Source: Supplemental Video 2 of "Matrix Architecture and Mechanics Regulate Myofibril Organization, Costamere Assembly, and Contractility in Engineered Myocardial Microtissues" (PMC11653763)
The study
The authors seed purified cardiomyocytes derived from human induced pluripotent stem cells (about 100 per tissue, no added stromal cells) on synthetic dextran vinyl sulfone fiber matrices suspended between two flexible PDMS posts. They vary fiber alignment, matrix stiffness and post stiffness separately and study tissue structure and function.

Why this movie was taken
It compares matrix stiffness with the other inputs held constant. Brightfield, no fluorescent marker. Three panels side by side, one tissue each, labelled 0.68 kPa (left), 10.1 kPa (middle) and 17.4 kPa (right). All have aligned fibers and posts of bending stiffness 0.41 N/m (the soft posts). The rectangular posts are at the top and bottom of each panel, with the tissue between them. Contractility was generally measured after 7 days of culture from post deflection, in spontaneous-activity recordings acquired at 65 Hz at 37 °C; the playback rate of this file is not stated and no clock is printed. Scale bar 100 µm.

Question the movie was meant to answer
How do the tissues and their posts move over time, and does this differ between the three matrix stiffnesses?

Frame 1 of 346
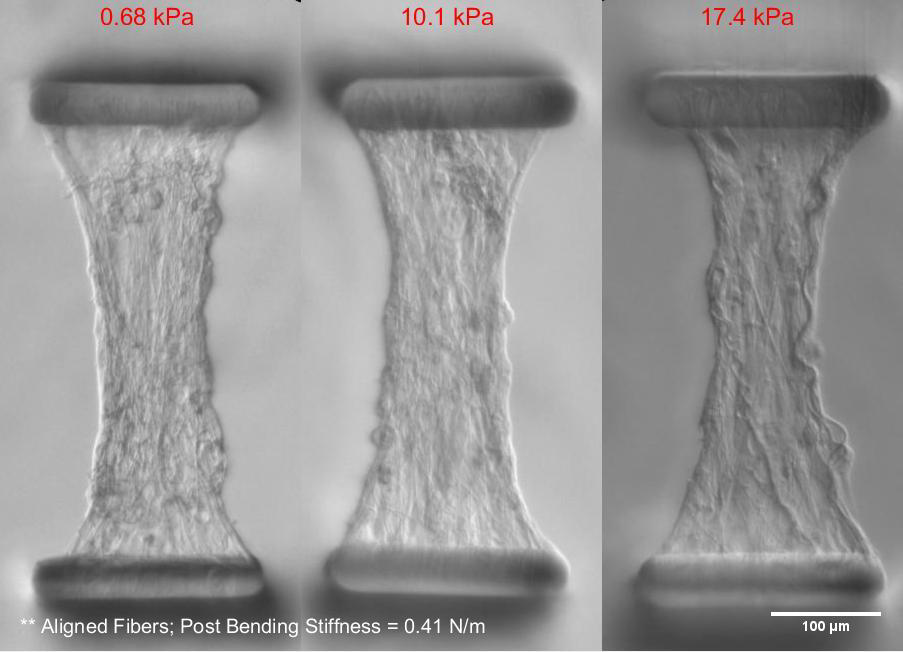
Each tissue is a miniature heart muscle: about 100 human iPSC-derived cardiomyocytes attached to a suspended mat of dextran fibers that runs between two flexible posts. Such cells normally pace themselves. An action potential spreads through gap junctions, calcium enters and triggers further release from the sarcoplasmic reticulum, and calcium-bound troponin lets myosin pull on actin. Calcium reuptake then allows relaxation, while the bent posts and stretched fibers recoil. Shortening must therefore work against two springs, the posts in series with the tissue and the fibers alongside the cells. With post stiffness and alignment held constant, the movie tests how the fiber spring affects the beat; a stiffer matrix might absorb more of the cells' force before it reaches the posts.

All three tissues are intact and anchored at both ends. Their grain follows the post-to-post axis, so the cells have probably elongated along the fibers, although sarcomeres are not resolved. Each tissue narrows at mid-length and flares at the posts, consistent with cells drawing the mat's free edges inward. Rounded cells cluster near the upper post at 0.68 kPa, and coarser cords and a ruffled edge mark the 17.4 kPa tissue. One still cannot show whether any tissue is resting or mid-beat.

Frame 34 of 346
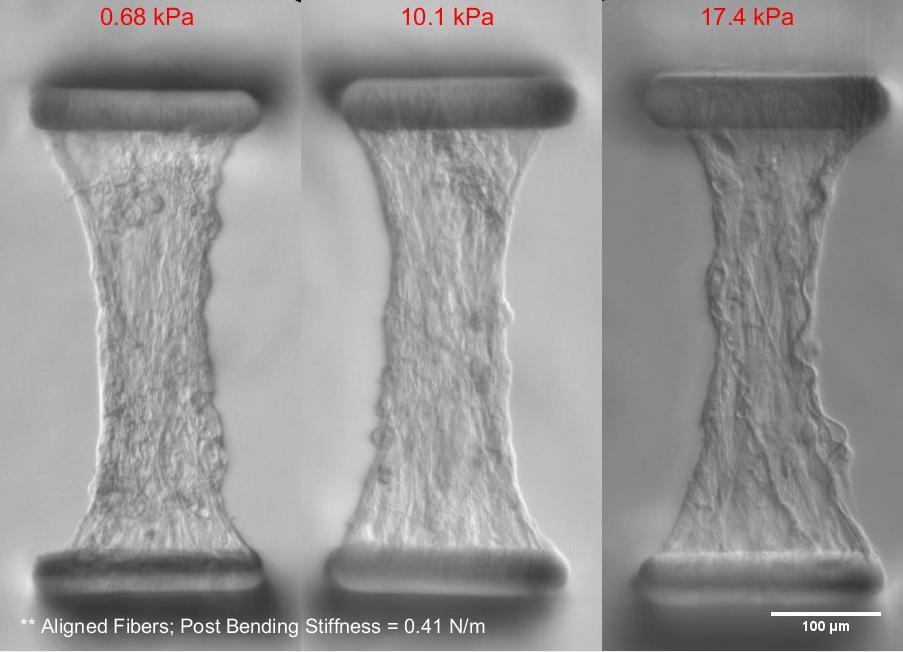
The cardiomyocytes in all three tissues have now beaten or begun to beat, so each has its own spontaneous activity. The 10.1 kPa tissue fires first: both posts start inward near frame 4, peak near frame 17 at about 4–5 µm each (just under 2 µN if the posts are linear springs), and are back at rest by about frame 30. The 17.4 kPa tissue follows, starting near frame 15 and peaking near frame 25 at about 2–4 µm per post (about 1.2 µN); it is still about 1 µm short of full relaxation. The 0.68 kPa tissue rests until about frame 28, then pulls both posts inward by roughly 5 µm each in about six frames (about 2 µN) and is still shortening. Its rounded cells near the upper post move down and its lower tissue moves up.

A quiet phase followed by an abrupt, two-ended pull fits a propagated action potential and calcium transient activating myosin almost synchronously, rather than slow remodelling or drift. Frame 1 therefore caught all three tissues at rest. The tissues are not in phase, and since they are separate preparations the order in which they fire says nothing about stiffness.

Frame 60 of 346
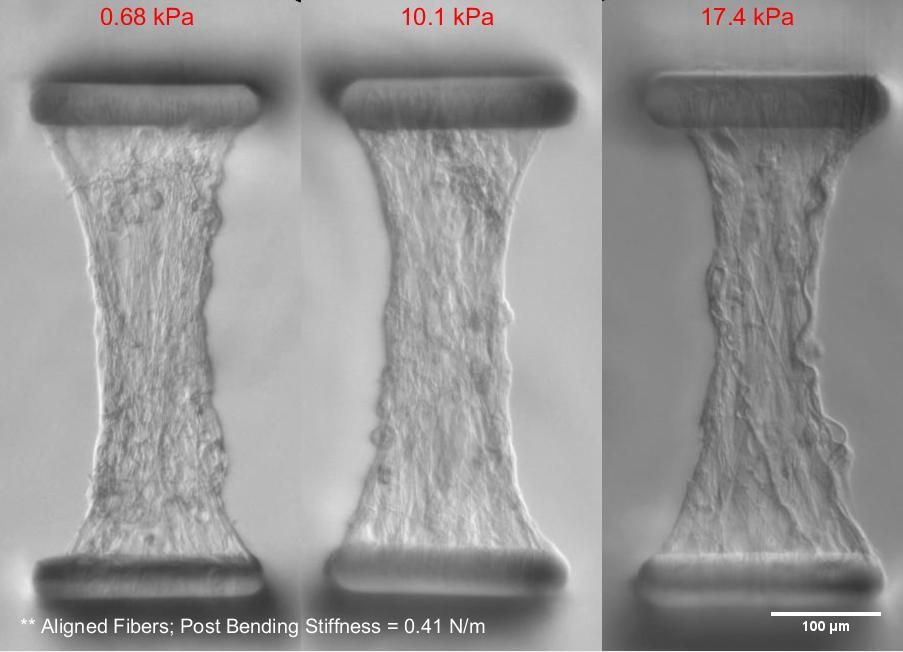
The cardiomyocytes on the 0.68 kPa matrix complete one full twitch. Frame 34 caught them still shortening: the posts keep moving inward to a peak near frame 44, roughly 8–10 µm each, or about 3.5–4 µN above resting tension. This is more than twice the post movement of the 10.1 kPa twitch and about three times that at 17.4 kPa. The tissue then relaxes, fastest between about frames 47 and 56, and is within about 0.5 µm of its starting length by frame 60. Calcium is probably being pumped back into the sarcoplasmic reticulum and extruded, so cross-bridges detach while the posts and stretched cell-fiber network pull the tissue out again. The rounded cells near the upper post return with it, showing elastic shortening rather than remodelling. If the file keeps every 65 Hz frame, peak to near-rest takes about 0.25 s.

The 17.4 kPa tissue recovers its last micrometre and then rests, as the 10.1 kPa tissue does throughout, both probably in diastole between pacemaker-triggered beats. The smaller twitches fit stiffer fibers carrying more of the myosin load, although fewer or less mature cells could do the same.

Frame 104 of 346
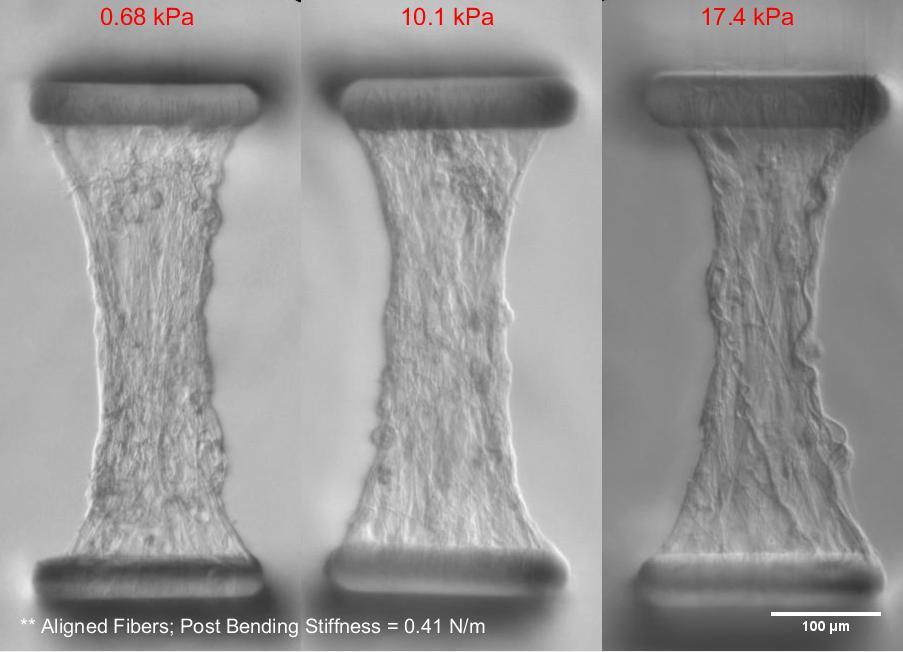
The cardiomyocytes at 10.1 and 17.4 kPa each give a second twitch, so both are beating repeatedly. At 10.1 kPa, both posts start inward near frame 72, peak near frame 85 at about 4–5 µm each (just under 2 µN), are half recovered by frame 93 and are back at rest by about frame 100. The dark cell cluster below the upper post shifts toward mid-length and returns with it, so the tissue shortens from both ends and recoils elastically. The 17.4 kPa posts start inward near frame 74, peak near frame 84 at about 2–4 µm (about 1.2 µN), and are back at rest by about frame 97, as in their first twitch. Both tissues repeat their first excursion closely, so the smaller movement on stiffer fibers is a stable property of each tissue. This fits stiffer fibers carrying more of the myosin-generated load and limiting shortening, although fewer or less mature cells could also produce a smaller beat.

The second peaks come 68 frames after the first at 10.1 kPa and 59 at 17.4 kPa, roughly 1.05 and 0.9 s if every 65 Hz frame is kept. Their beats overlap here only because those different rhythms happen to meet.

The 0.68 kPa tissue stays relaxed, probably between pacemaker-triggered action potentials.

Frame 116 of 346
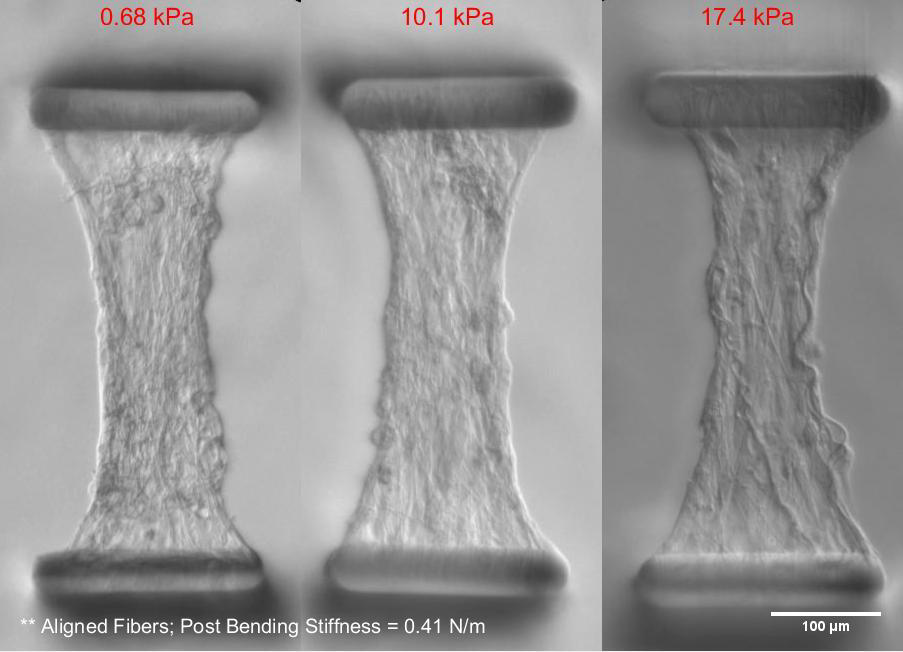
The cardiomyocytes on the 0.68 kPa matrix have fired again, so the first twitch was part of repeated spontaneous beating. This tissue rests until about frame 110, then shortens within a few frames: both posts are now roughly 5 µm inward, and the rounded cells below the upper post and the tissue above the lower post move toward mid-length. The excursion matches frame 34, which was also on the rising phase, so this is probably not yet the peak. The similar early pull suggests that calcium release and myosin activation recruit the tissue much as before.

The two similar phases are about 82 frames apart, or roughly 1.3 s (near 48 beats per minute) if every 65 Hz frame is kept. This is a slower rhythm than in the other two tissues. A slow diastolic depolarization probably fills the pause.

The 10.1 and 17.4 kPa tissues both stay at rest after their earlier twitches, which fits their own rhythms.

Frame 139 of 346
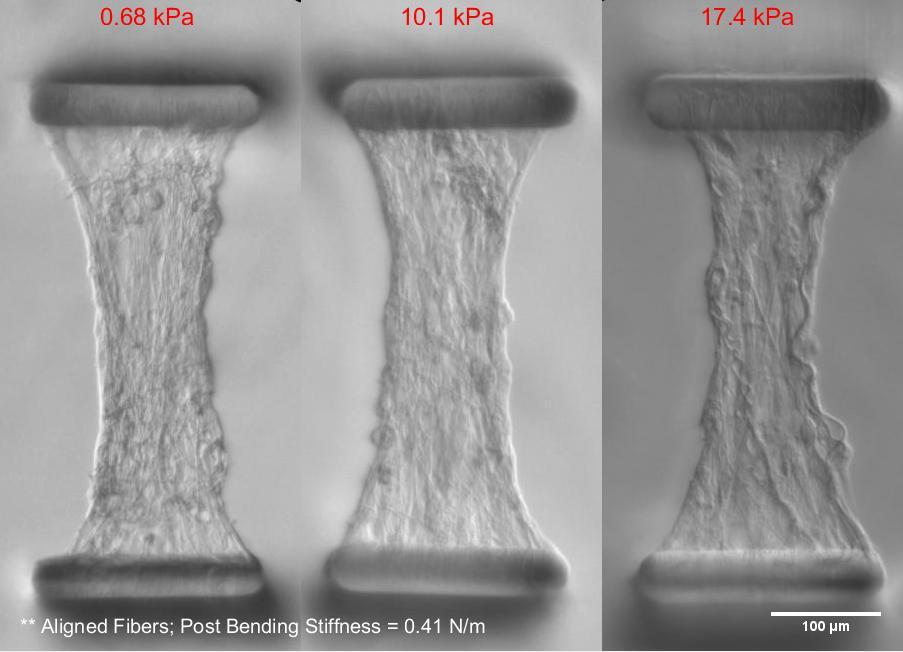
The cardiomyocytes on the 0.68 kPa matrix finish their second twitch. Both posts move further inward until about frame 126, roughly 8–10 µm each, or about 3.5–4 µN above resting tension. Relaxation is fastest between about frames 129 and 136, and the posts and the rounded cells near the upper post are within about 1 µm of rest by frame 139. The second beat closely repeats the first in size and timing, so calcium release and reuptake are probably recruiting and releasing the myofilaments much as before.

The cardiomyocytes at 17.4 kPa begin a third twitch. Both posts start inward near frame 133 and are already about 2–3 µm in. The ruffled edge at mid-length is drawn inward with them, by about 2.5 µm, so the middle of the tissue and its two ends shorten together. The onset comes 59 frames after the previous one, the same spacing as before, which points to a steady pacemaker rhythm.

The 10.1 kPa tissue stays at rest after its earlier twitch, probably still between action potentials.

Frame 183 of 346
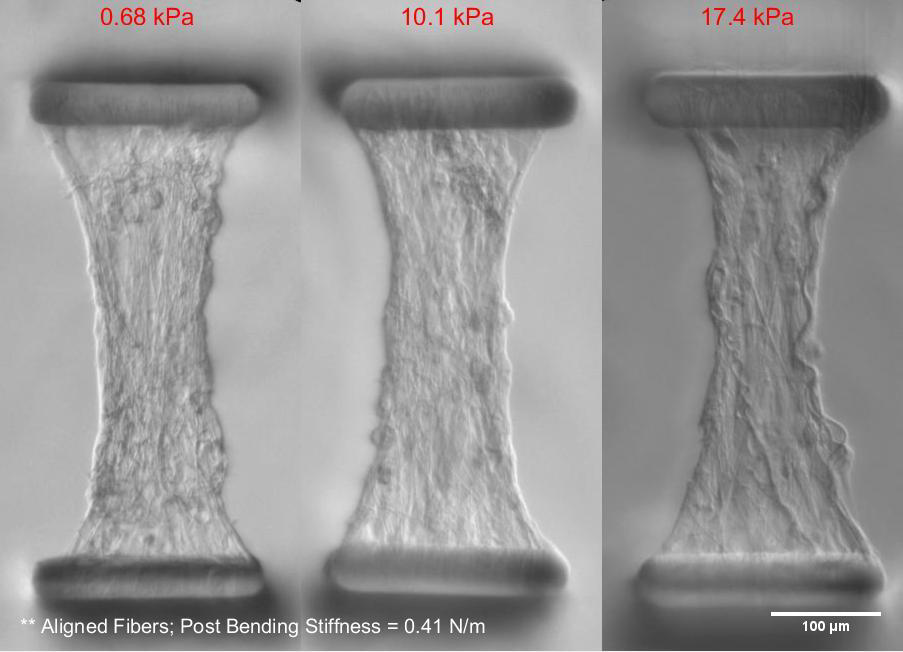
The cardiomyocytes at 10.1 and 17.4 kPa each complete their third twitch, again overlapping. At 10.1 kPa, both posts start inward near frame 140, peak near frame 154 at about 4–5 µm each (almost 2 µN), and are back at rest by about frame 168. This repeats the earlier twitch after 69 frames, roughly 1.05 s if every 65 Hz frame is kept, so this tissue keeps its own pacemaker rhythm.

At 17.4 kPa, the contraction under way at frame 139 peaks near frame 143, with the posts about 2–4 µm inward (about 1.2 µN), and is essentially over by frame 158. The ruffled mid-length edge moves back out with the posts and returns to its resting place, so the shortening is elastic. Its peak again equals the two earlier ones.

Excursion falls with matrix stiffness in every beat so far, as expected if stiffer fibers carry more myosin load, though with one tissue each, cell number or maturity could contribute. The 0.68 kPa tissue remains relaxed between beats.

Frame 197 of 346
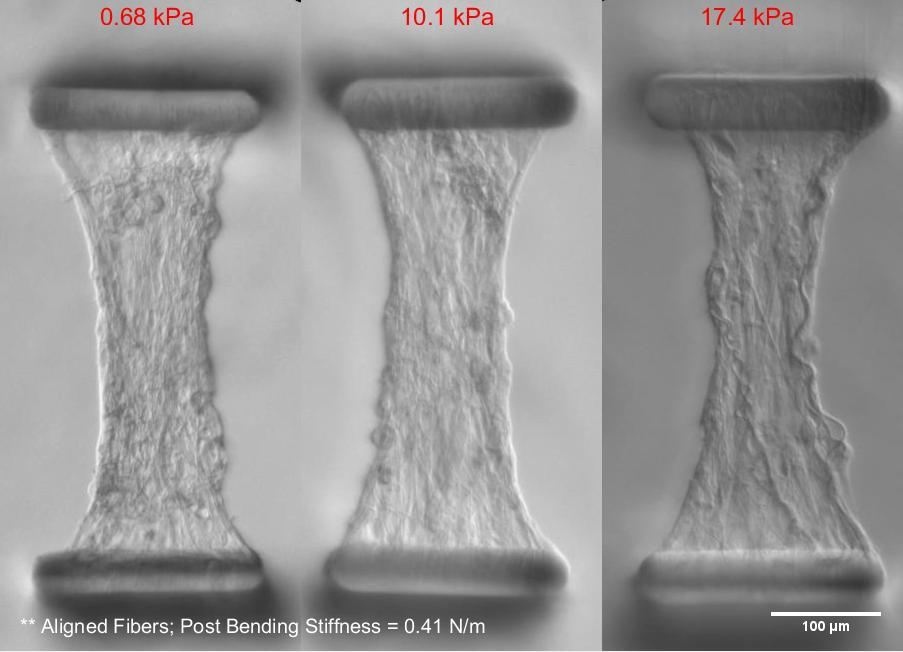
The cardiomyocytes on the 0.68 kPa matrix begin their third twitch. This tissue rests until about frame 191, then shortens abruptly: both posts are now roughly 5 µm inward, and the rounded cells near the upper post and the tissue above the lower post move toward mid-length. This matches the rising phase at frames 34 and 116, so the onsets are 82 and 81 frames apart. Such regularity fits a stable pacemaker rhythm, about 1.25 s per beat if every 65 Hz frame is kept.

The 17.4 kPa tissue contracts for a fourth time: its posts start inward near frame 192 and are now about 2–3 µm in, and its ruffled mid-length edge is drawn inward as at frame 139. The onset comes 59 frames after the last, as for every earlier beat, so this tissue too is regularly paced and beats faster than the other two, about once per 0.9 s. The cells clearly generate tension, and their stiff fibers probably bear much of it.

The 10.1 kPa tissue stays relaxed between beats.

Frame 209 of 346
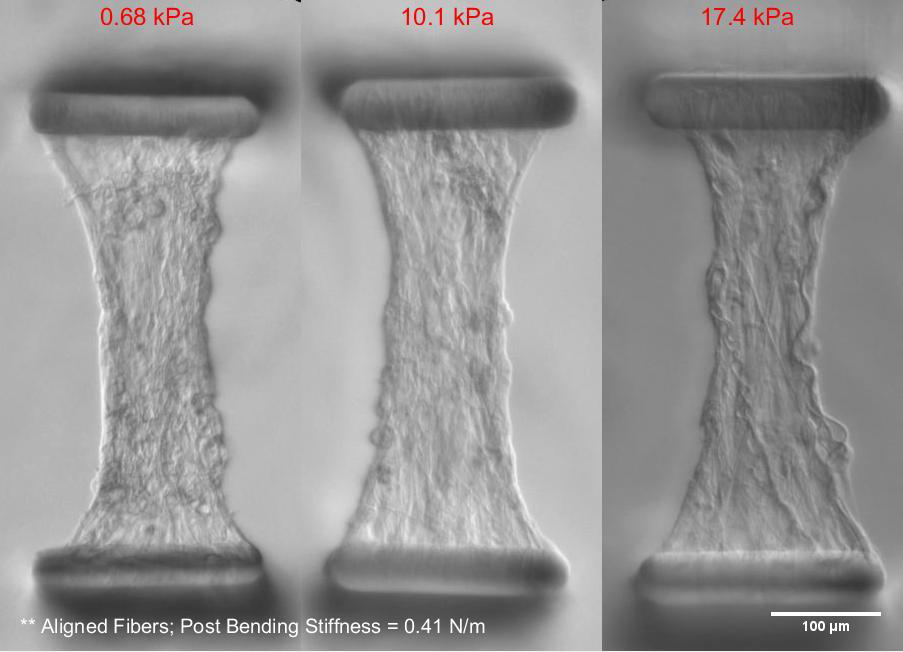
The cardiomyocytes on the 0.68 kPa matrix complete the shortening phase of their third twitch and are now near peak tension. Shortening slows steadily: both posts gain most of their remaining inward travel by about frames 201–203, creep to a maximum near frame 207, and are still some 8–10 µm from rest at frame 209, or about 3.5–4 µN each. The rounded cells near the upper post move inward with it and stop too. Such a rounded peak is expected when cross-bridge force, near its calcium-driven maximum, balances the restoring force of the bent posts and any strained fibers. Its height equals the first two beats, so peak contractile force has not visibly run down. Relaxation has barely begun.

The 17.4 kPa tissue peaks near frame 202, at about 2–4 µm per post, and is already half relaxed by frame 209. Its contraction is therefore briefer, probably because less shortening has to be built up and released against the stiffer fibers. In the 10.1 kPa tissue, both posts have moved inward by about half a micrometre in the last frames, which is probably the start of its next twitch.

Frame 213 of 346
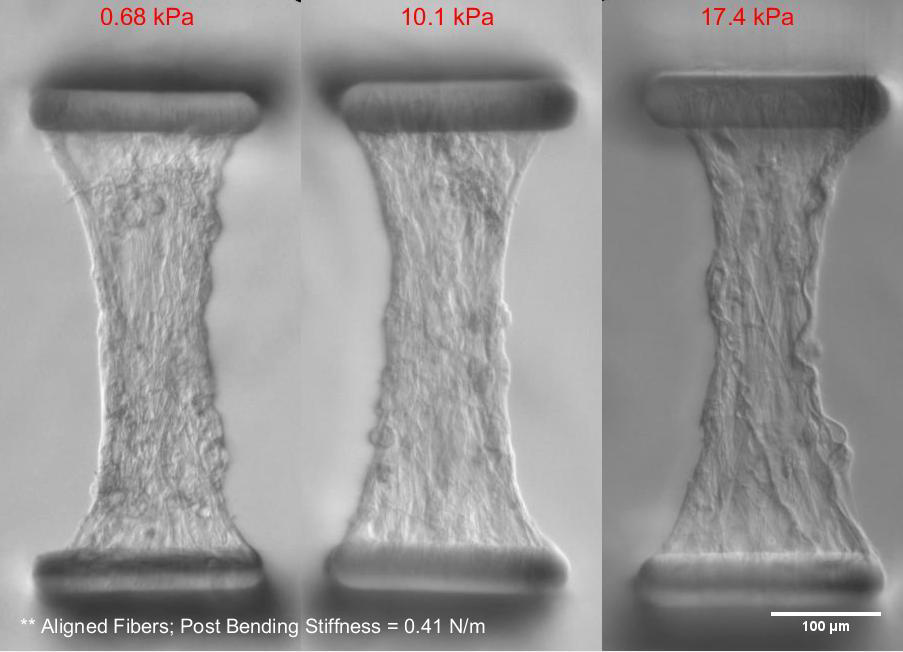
The cardiomyocytes on the 0.68 kPa matrix leave their peak and relax from the third twitch. Both posts have moved outward by roughly 3 µm since frame 209, with most of the movement after frame 210, and the rounded cells near the upper post travel outward with them. The posts remain about 5–6 µm inward, so roughly a third of the added tension, some 1.2 µN per post, has gone in about 60 ms if every 65 Hz frame is kept. Calcium is probably being returned to the sarcoplasmic reticulum and extruded, so cross-bridge force falls below the elastic pull of the bent posts and strained fibers. Both ends yield together, as in the earlier beats, which fits well-coupled cells relaxing in near synchrony.

The 10.1 kPa tissue is now clearly in its fourth twitch: both posts move toward each other and are 2–3 µm inward, about halfway to the peak of its earlier beats, and 68 frames after the same phase of the last one. The 17.4 kPa tissue finishes relaxing over the same few frames, its posts now within about 0.3 µm of rest.

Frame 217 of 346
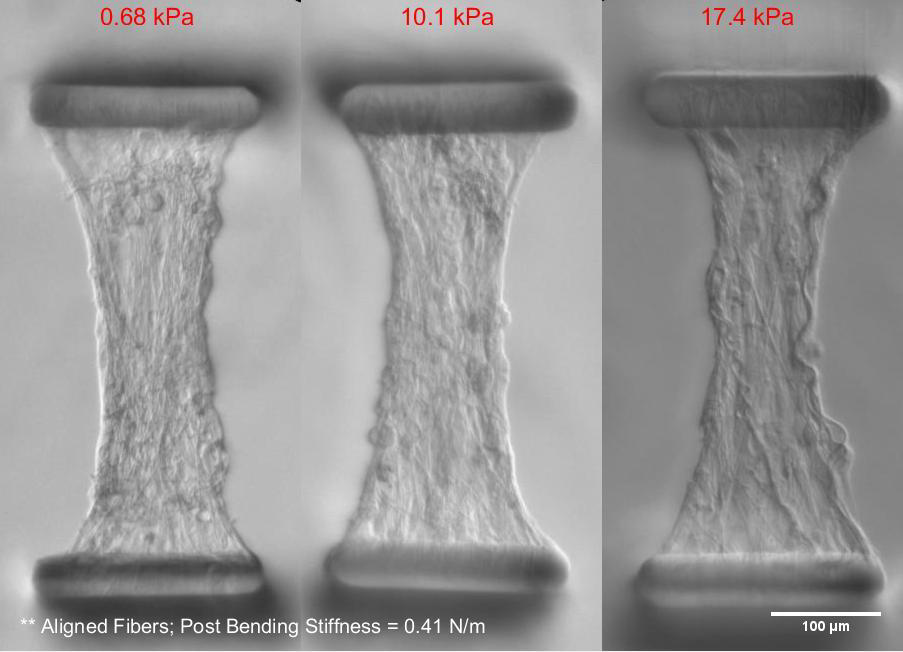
The cardiomyocytes on the 0.68 kPa matrix give up most of their remaining twitch tension. Both posts swing outward by another 3.5–4 µm in four frames, leaving them about 2 µm from rest, so roughly 1.5 µN per post has gone in about 60 ms if every 65 Hz frame is kept. The rounded cells near the upper post and the tissue above the lower post move out with them. Tension falls from near its peak to about a quarter within eight frames, similar to the first two beats, which suggests that calcium removal and cross-bridge detachment still keep pace.

The cardiomyocytes at 10.1 kPa carry their fourth twitch close to its peak. Both posts are now 3–4.5 µm inward, nearly nine-tenths of the excursion of its earlier beats, and they gain less with each frame as cross-bridge force approaches balance with the posts and fibers.

The 17.4 kPa tissue shows no clear movement, resting between beats.

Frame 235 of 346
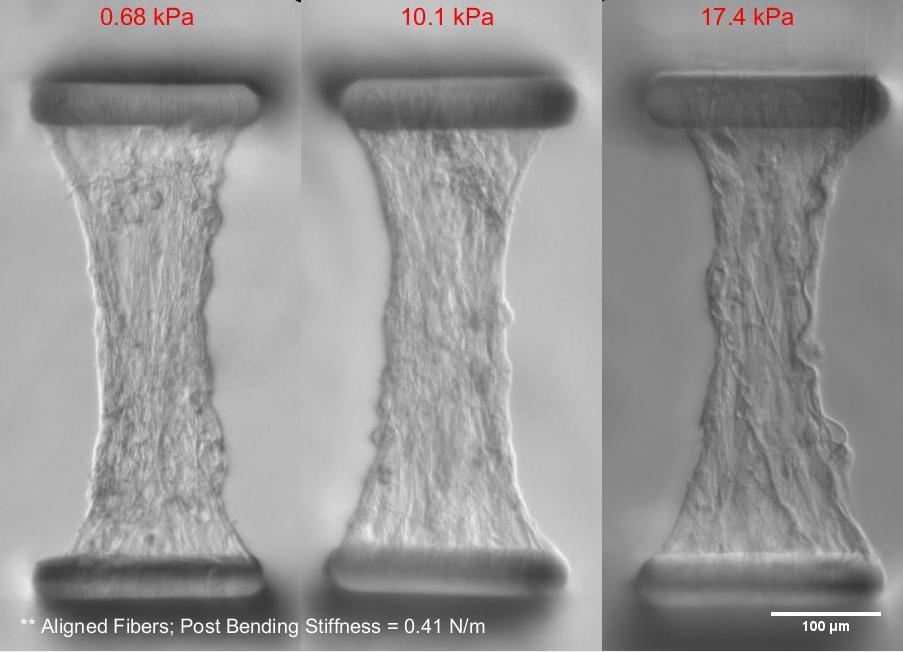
The cardiomyocytes on the 10.1 kPa matrix complete their fourth twitch. Both posts reach maximum inward travel near frame 221, about 4–5 µm each or almost 2 µN, have lost about a fifth of it by frame 226, and recoil fastest over the next few frames. By frame 235 they are within about 0.2 µm of rest, with the dark cell cluster carried back toward the upper post. The peak comes 67 frames after the third, close to the spacing of the earlier beats, and its size is the same. Steady size and interval suggest stable pacing and reproducible calcium cycling, with elastic recoil lengthening the tissue as cross-bridges detach.

At 0.68 kPa, the posts recover their last 2 µm, slowly toward the end, and the tissue rests, probably in diastole. The 17.4 kPa tissue stays at rest; at its 59-frame rhythm the next beat is not yet due.

